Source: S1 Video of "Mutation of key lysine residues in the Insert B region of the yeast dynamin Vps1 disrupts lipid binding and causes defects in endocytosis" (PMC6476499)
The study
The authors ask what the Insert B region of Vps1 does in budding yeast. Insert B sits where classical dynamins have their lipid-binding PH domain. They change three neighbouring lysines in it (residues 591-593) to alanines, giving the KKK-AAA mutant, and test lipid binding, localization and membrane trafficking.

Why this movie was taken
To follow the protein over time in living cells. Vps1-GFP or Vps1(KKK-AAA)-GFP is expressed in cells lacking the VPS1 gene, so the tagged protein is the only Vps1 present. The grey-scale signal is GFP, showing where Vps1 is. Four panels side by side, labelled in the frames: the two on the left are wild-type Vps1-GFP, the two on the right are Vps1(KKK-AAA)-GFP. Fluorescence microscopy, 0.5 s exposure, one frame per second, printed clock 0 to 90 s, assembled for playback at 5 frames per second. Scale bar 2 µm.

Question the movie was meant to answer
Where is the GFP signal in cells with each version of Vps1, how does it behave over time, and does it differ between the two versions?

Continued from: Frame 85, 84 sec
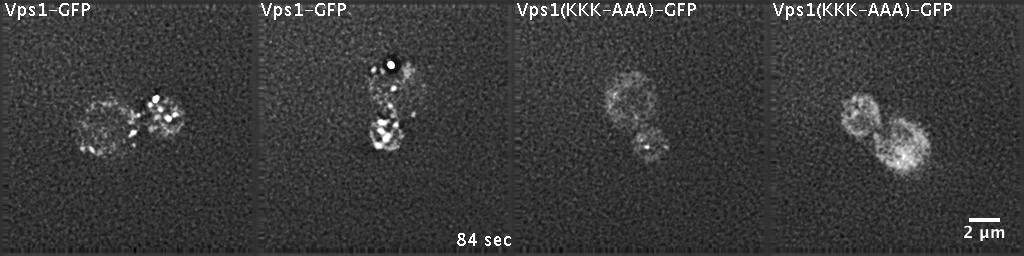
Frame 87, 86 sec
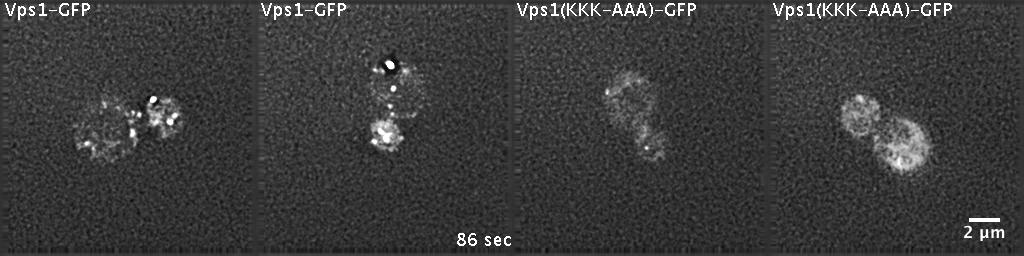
Wild-type Vps1 draws together inside the second bud while its anchored assemblies in the mother persist. Several separate bodies at 84 s crowd toward the centre at 85 s and form one branched mass at 86 s. The bright body near the neck is lost and signal around the mass becomes hazier. Membranes carrying Vps1 are probably clustering again, though peripheral ones leaving focus would add haze.

In that mother, the signal linking chain and bud at 84 s resolves into two distinct puncta, so it was not a lasting bridge. The side arm returns as a faint beaded line by 86 s, again reversible. The far-pole assembly becomes oblong at 86 s, through remodelling, a touching neighbour or movement during exposure. In the first mother, two neck-side spots close into a short bar.

The mutant's bud punctum in the third pair has lasted 86 s, though dimmer, while an edge spot brightens in its mother at 86 s. In the fourth pair, mutant Vps1 stays mostly diffuse.

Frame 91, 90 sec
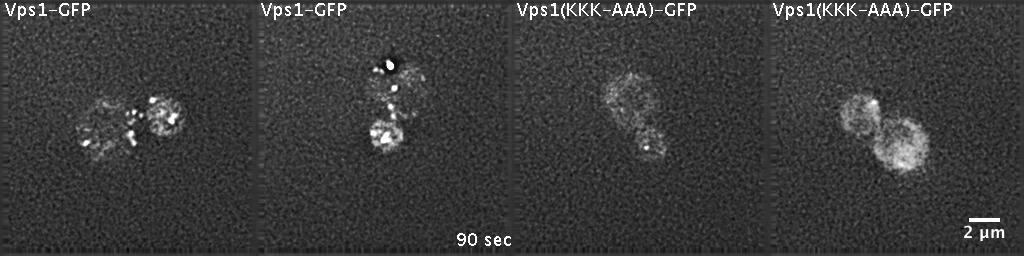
Vps1 ends the recording as it began: the wild type is assembled on persistent and mobile structures, the mutant mostly dispersed. In the second mother, the far-pole assembly and inner punctum have lasted all 90 s. The chain punctum brightens at 88-89 s, and by 90 s a second punctum lies on its neck side, as at 85-86 s, through a membrane returning, Vps1 recruitment or refocusing; no crossing is shown. Its bud's branched mass pulls into a compact central body by 88 s, which stays elongated at 89-90 s while discrete spots reappear around it, so here the clustering outlasts a few seconds. In the first pair, the neck-side bar reopens by 87 s, and the bright spot at the bud's edge holds through 90 s.

The third bud's mutant punctum persists to 90 s, back at its usual brightness, but its mother's edge spot is gone by 87 s. In the fourth bud, a patch appears at the edge at 89 s and is compact at 90 s, probably brief cortical binding. That mother's far half is brighter because vacuole-like dark lobes fill the neck-facing half, not because mutant Vps1 binds there. Overall, the lysines promote membrane assembly without being absolutely required; reduced lipid binding is plausible but not measured here.

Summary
Vps1, from other work, assembles on membranes and uses GTP to constrict or cut them in endosomal sorting and endocytosis. Here the wild-type protein sits mainly in bright puncta over a weak cytosolic pool from 0 to 90 s. Some assemblies are anchored: in the second mother, the far-pole assembly and inner punctum last throughout, as do the first mother's neck-side groups. The far-pole assembly shrinks, mostly at 25-41 s, from a lobed cluster to a compact oval. Other puncta regroup within seconds, and the second pair's side arm switches between a line and spots (37-41, 44-49, 55 s), probably mobile membranes clustering reversibly. Wild-type puncta never enter the mothers' dark centres but line their margins, so these are probably vacuoles. Signal bridges the necks at 76 s (first pair) and 83-84 s (second pair), and a bar becomes two spots in the first bud at 83-84 s; neither transport nor fission is established.

Mutant Vps1 stays mostly diffuse around dark areas that persist all movie. Its specks are usually brief, although one neck site in the fourth pair recurs at 56-61 s and one bud punctum in the third pair lasts 90 s at nearly constant brightness.

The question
Wild-type Vps1 is concentrated in many puncta, some stable and others rearranging each second; Vps1(KKK-AAA) is largely cytosolic, with few, mostly short-lived spots. Each wild-type cell averages about 5-9 bright puncta, against about 0.4-2.5 in mutant cells. Half or more of wild-type puncta detections belong to spots followed for at least 3 s, against 12% or fewer for the mutant outside its one persistent punctum. The movie answers clearly for these four budded cells, but only partly in general: there are two examples per version. It does not identify the membranes, measure lipid binding or protein level, or show whether traffic fails, and it cannot separate disassembly from focus loss. The lysines therefore promote punctate assembly but are not absolutely required. Reduced membrane binding is the likely cause: in other work, deleting these lysines lowers phosphoinositide binding and leaves Vps1 diffuse at normal expression [PMC13534707].

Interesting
1. The mutant's bud punctum persists for 90 s, drifting only about 0.3 µm with little change in brightness. Partner proteins, other binding sites in Insert B or self-assembly may hold it, or it may be an aggregate. Its persistence is clear in this cell; its cause is unknown. Test with FRAP, endosome markers, Hsp104 for aggregates, and counts across many cells.

2. Wild-type puncta collect beside the neck on the mother's side in both pairs and line the margin of the dark, vacuole-like area. They may be prevacuolar endosomes, which are long-lived and usually attached to the vacuole [PMC7338053]. I am fairly sure of the pattern, but only two cells show it. Test with Vph1, Vps8, Sec7, Abp1 and septin markers, then actin depolymerization.

3. The second mother's far-pole cluster loses about half its bright area between 25 and 34 s as lobes and spots part from it, while the inner punctum keeps its brightness. Membranes could be dispersing, dividing or leaving focus; bleaching is unlikely, but I have low confidence in any one cause. Test with fast 3D two-colour imaging and a GTPase-defective Vps1.

